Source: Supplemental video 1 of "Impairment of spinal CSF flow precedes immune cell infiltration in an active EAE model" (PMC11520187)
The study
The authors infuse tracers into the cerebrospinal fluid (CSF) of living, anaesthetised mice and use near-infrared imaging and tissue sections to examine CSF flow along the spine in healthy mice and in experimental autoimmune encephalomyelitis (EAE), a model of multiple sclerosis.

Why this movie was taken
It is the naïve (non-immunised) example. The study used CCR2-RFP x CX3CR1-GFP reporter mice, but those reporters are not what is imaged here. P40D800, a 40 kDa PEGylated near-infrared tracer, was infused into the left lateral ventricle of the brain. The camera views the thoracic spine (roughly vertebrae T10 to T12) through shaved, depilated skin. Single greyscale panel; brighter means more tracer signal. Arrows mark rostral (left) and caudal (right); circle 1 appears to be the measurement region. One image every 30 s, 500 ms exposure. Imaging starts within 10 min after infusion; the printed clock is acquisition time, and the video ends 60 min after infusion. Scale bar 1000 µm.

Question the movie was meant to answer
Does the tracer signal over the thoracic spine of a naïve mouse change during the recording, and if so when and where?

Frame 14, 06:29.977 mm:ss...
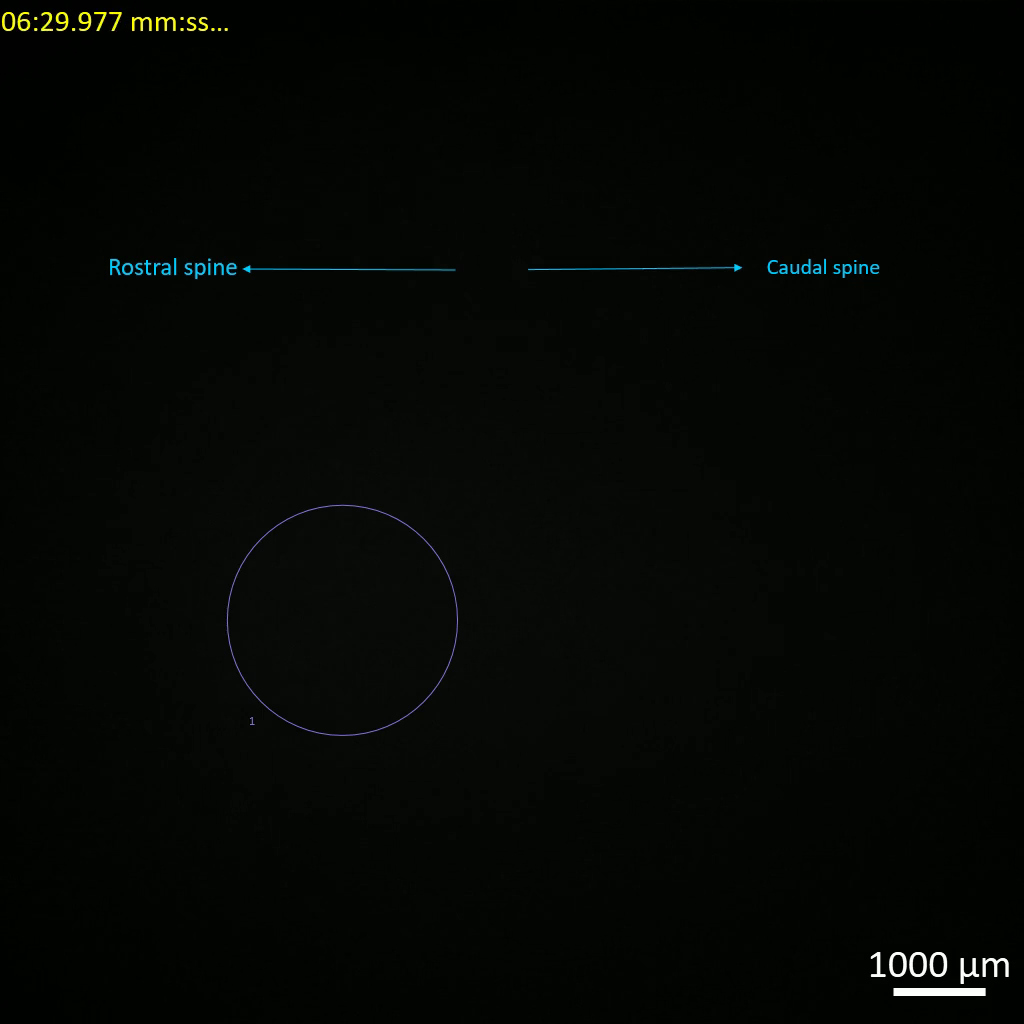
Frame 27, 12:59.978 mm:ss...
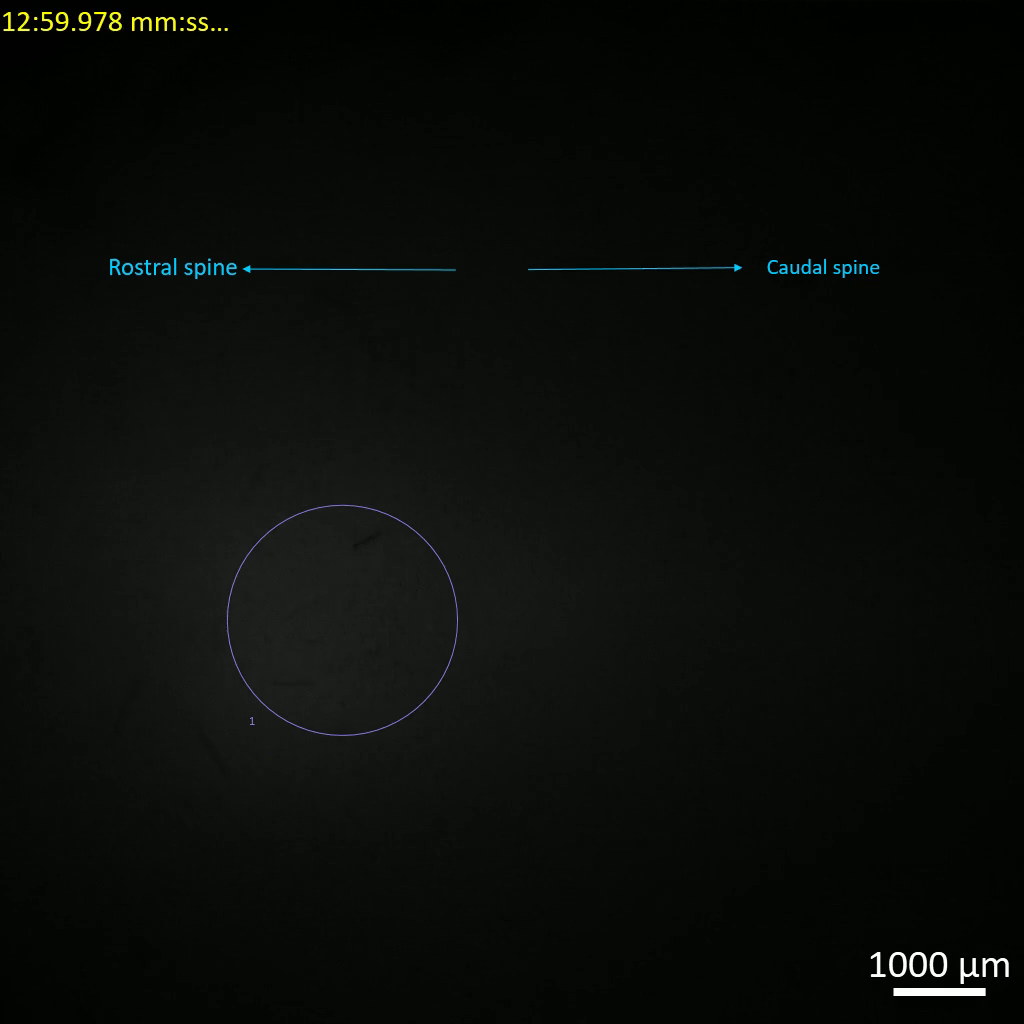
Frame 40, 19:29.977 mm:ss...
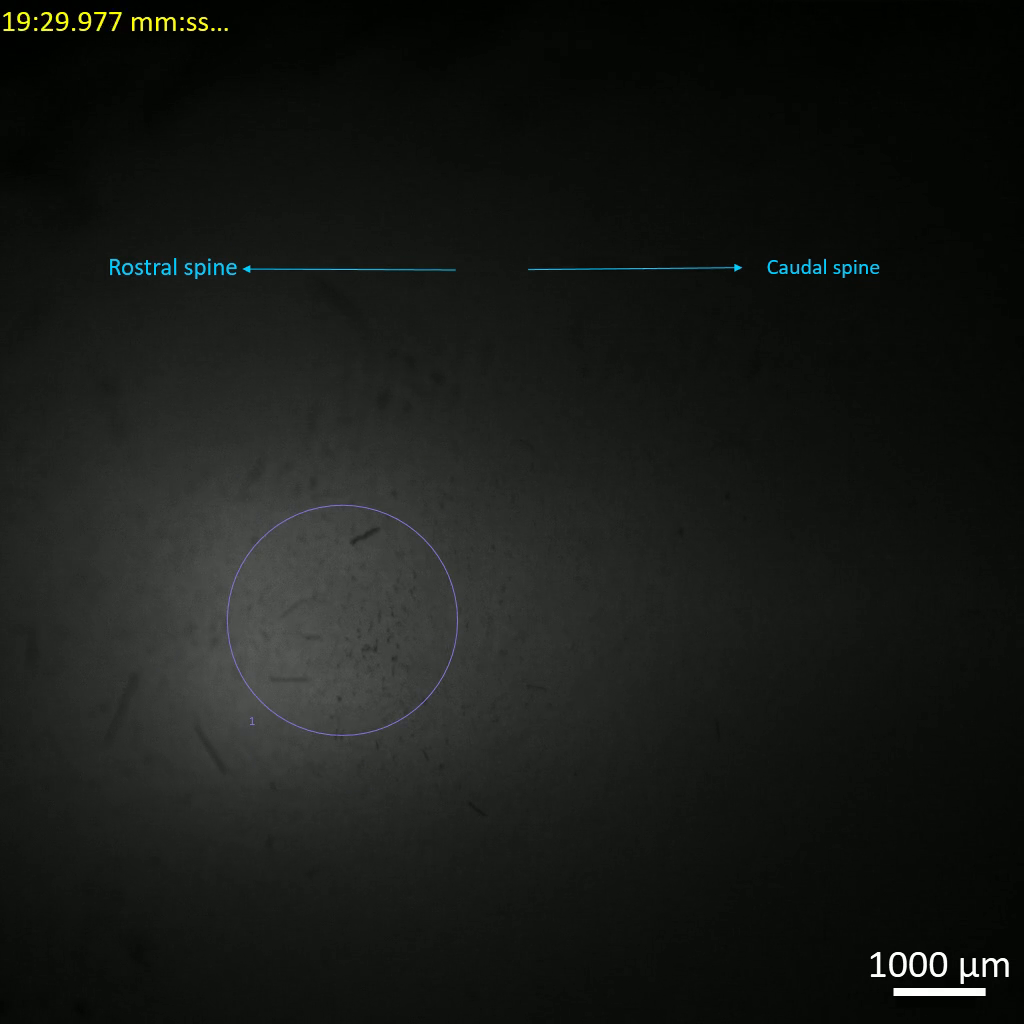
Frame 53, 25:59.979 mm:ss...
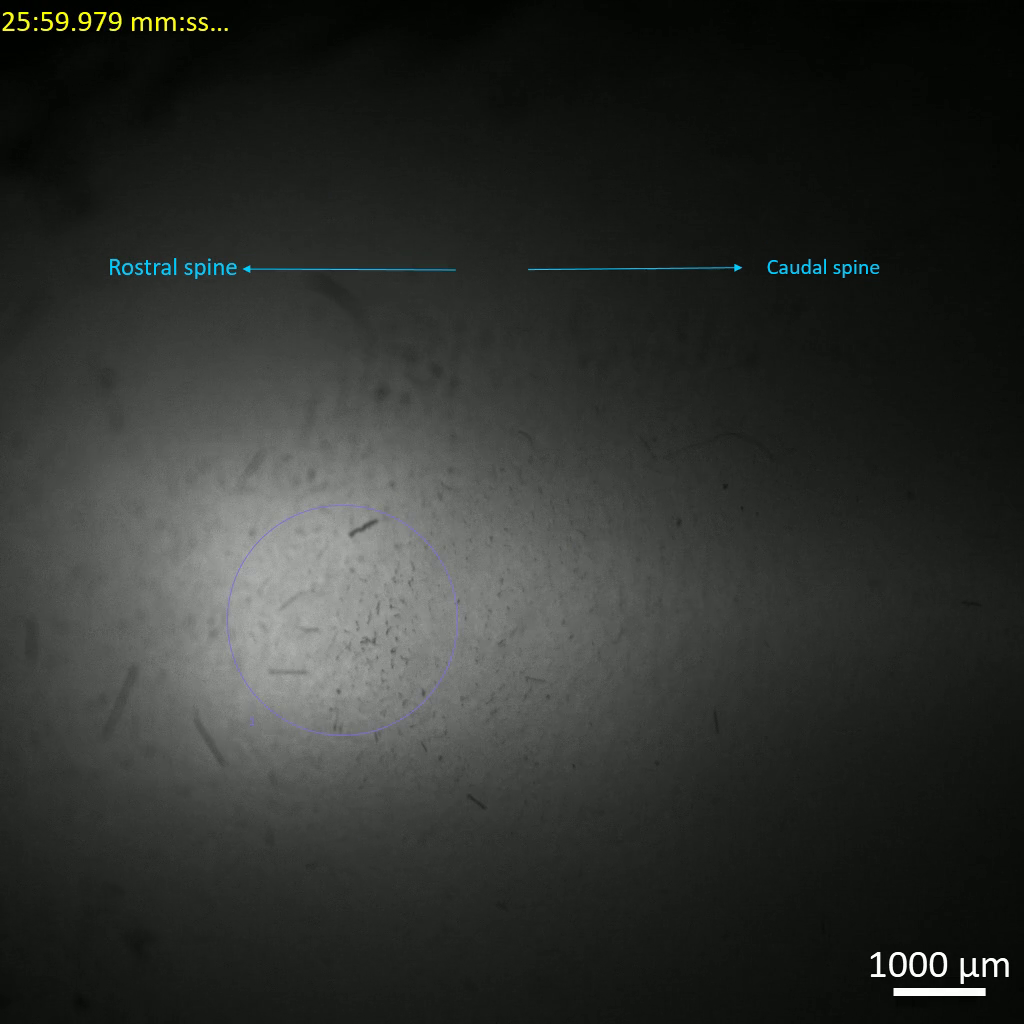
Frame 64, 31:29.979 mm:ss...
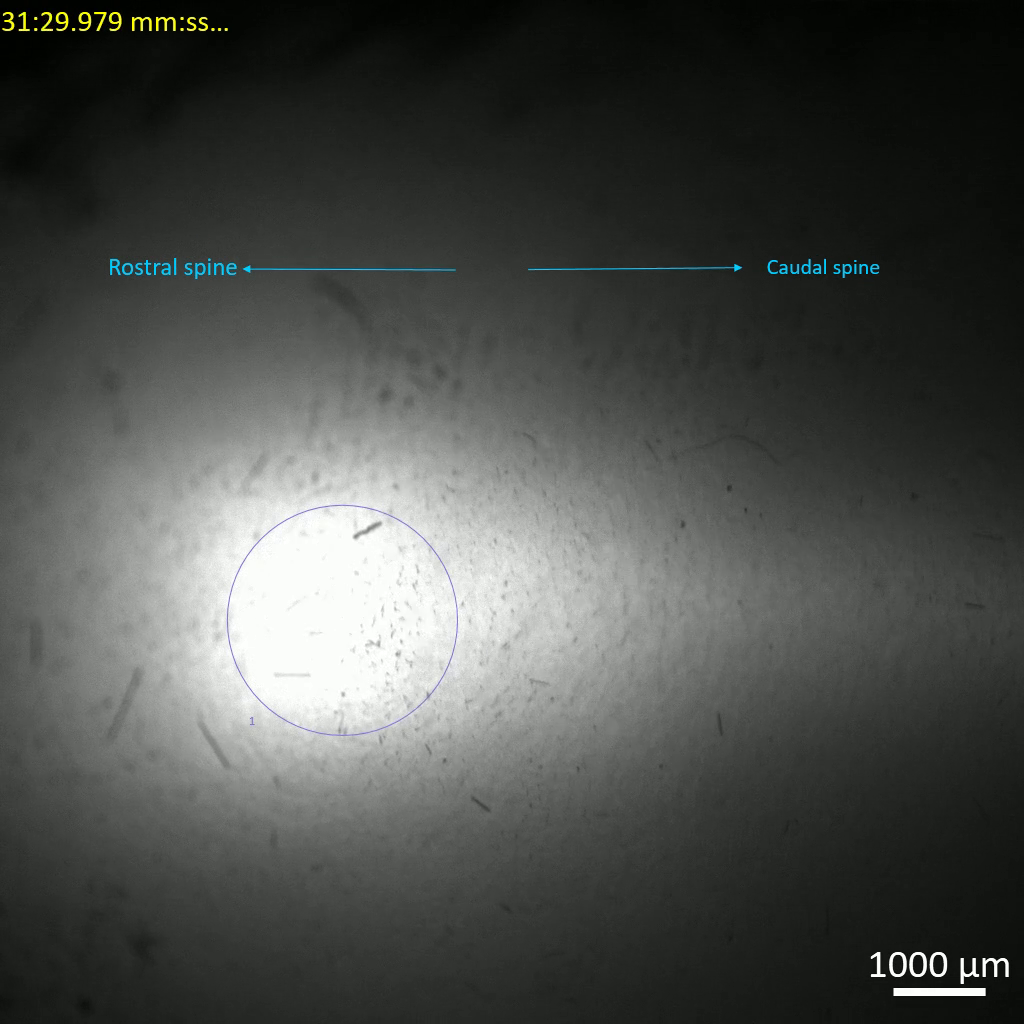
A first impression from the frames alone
Ventricular tracer reaches the lower thoracic CSF space strongly after a delay and shows no washout by about 60 min. Frames: the axis goes from a faint baseline glow, through a weak rise from about 2.5 min, to a display-white zone with a caudal band. Both field edges are still brightening at 48.5 min, while tissue to the sides stays much darker. The axial pattern makes illumination drift or purely blood-borne tracer a poor main explanation. Inference: delivery down the canal exceeds local clearance for most of the recording. My notes describe the companion EAE mouse as flat for about 25 min and then only faintly and diffusely brighter, so the contrast may reflect altered spinal CSF delivery. This is one animal per condition.

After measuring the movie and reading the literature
Brain tracer reaches lower spine after a delay
In one healthy anaesthetised mouse, a dye put into the brain's fluid begins to glow along the lower thoracic spine after a delay and its surroundings are still brightening at one hour, while one mouse with multiple-sclerosis-like disease shows almost none of this, as the source paper itself reports.

What cannot be tested comes first: the movies are 8-bit and clipped, with one animal per condition, no blood time course and no frames past 60 min.

The observation holds in 1 of 1 naive movie. The circle over the lower thoracic spine climbs from 4.7 units to 12 by frame 19 and 233 by frame 61, then clips. By frame 69, 99% of it is clipped, so it cannot show a peak. The unclipped axial edges never fall in 54 steps between frames 44 and 98, though their rise slows by about half. The paper's raw group curve is also still climbing at 60 min. The light forms a midline band about 3.5 mm wide.

The 1 EAE movie lacks that band. Its circle is flat for about 25 min, then gains 3-4 units. Flanks gain 0.4-0.5 of the axis in the naive mouse but close to the same as the axis in EAE. Against my reading, the naive flanks rise nearly in proportion to the axis for much of the recording; scatter from a midline source predicts this, but a small blood share is not excluded. Blood cannot be the main cause, since saphenous vein signal is no lower in EAE.

The paper's sections put most thoracic tracer in the subarachnoid space, far more than in the central canal. Some tracer still reaches thoracic cord at EAE peak, so delivery is reduced, not abolished. That delivery exceeds clearance is an inference; neither flux was measured, and the cause of the EAE reduction is untested here.

Two features should not be over-read. The white zone appears to march caudally for nearly 20 min, but scaled time courses differ by only about 1 min across the field, so this is mainly a brightness threshold. A near-pause around frames 37-43 coincides with tissue movement.

The source text and Fig. 1 report the delay, the steady increase and the EAE contrast in eight naive and six peak mice. The nearest other paper that I opened, a whole-mouse tomography study, finds thoracic tracer already dense at 5-15 min and reduced by 30 min in awake mice with quantum dots, so the timing here belongs to this anaesthetised preparation and tracer. Nothing substantive is left as new. The score is low because the finding is the paper's own headline result.

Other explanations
Blood-borne tracer as main cause: about 2%. Predicts similar axis and flanks. Flank/axis is about 0.4-0.5 in naive but close to 1 in EAE, and blood signal at 60 min is no lower in EAE. The constant naive ratio leaves a small blood share possible.
Illumination or exposure drift: about 1%. Naive increment fits the axial map (r 0.96) better than its own baseline (r 0.62).
Central canal as main source of the thoracic glow: about 5%. Tracer does run fast in the canal, but thoracic canal OVA is 530 counts against roughly 10,000 in the naive thoracic subarachnoid space, and canal signal rises at preonset and onset while the spinal NIR signal falls (Figs 1E, 2C, 3A). The movie alone cannot separate them.
Failed infusion in EAE: about 2%. Mice without cervical-node signal were discarded.
Travelling caudal front: not supported after normalisation.

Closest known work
PMC11520187 (source, opened): the same result with more animals, sections and blood controls. Nothing substantive is left as new.
PMC9960470 (opened at passages): whole-mouse cryo-fluorescence after ventricular quantum dots in healthy mice. Same: tracer reaches spinal subarachnoid space and canal. Differs: awake after infusion, one tracer bolus over 2 min, and thoracic signal is dense at 5-15 min and much reduced by 30 min, so delay and lack of washout here should not be generalised beyond anaesthetised mice with this tracer.
PMC8855808 (opened at passages): mouse MRI, ventricular infusion, contrast flows down the spine; cervical level, no EAE.
PMC6338719 (opened at passages): same group and approach; returned passages gave no spinal kinetics.
Ma et al. 2019 J Exp Med: not found or opened; known only through the source paper's summary.

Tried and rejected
Caudally travelling front: vanished after normalising each position. Biphasic arrival at frames 37-43: coincides with tissue movement, not claimed. Circle washout: untestable after clipping. EAE increment map correlations (0.70 with baseline, 0.60 with the naive axial map; the fit needs some axial share) do not settle its source, so it is not called purely blood. First registration failed with a script error, redone. A guessed PMC id was a different article.

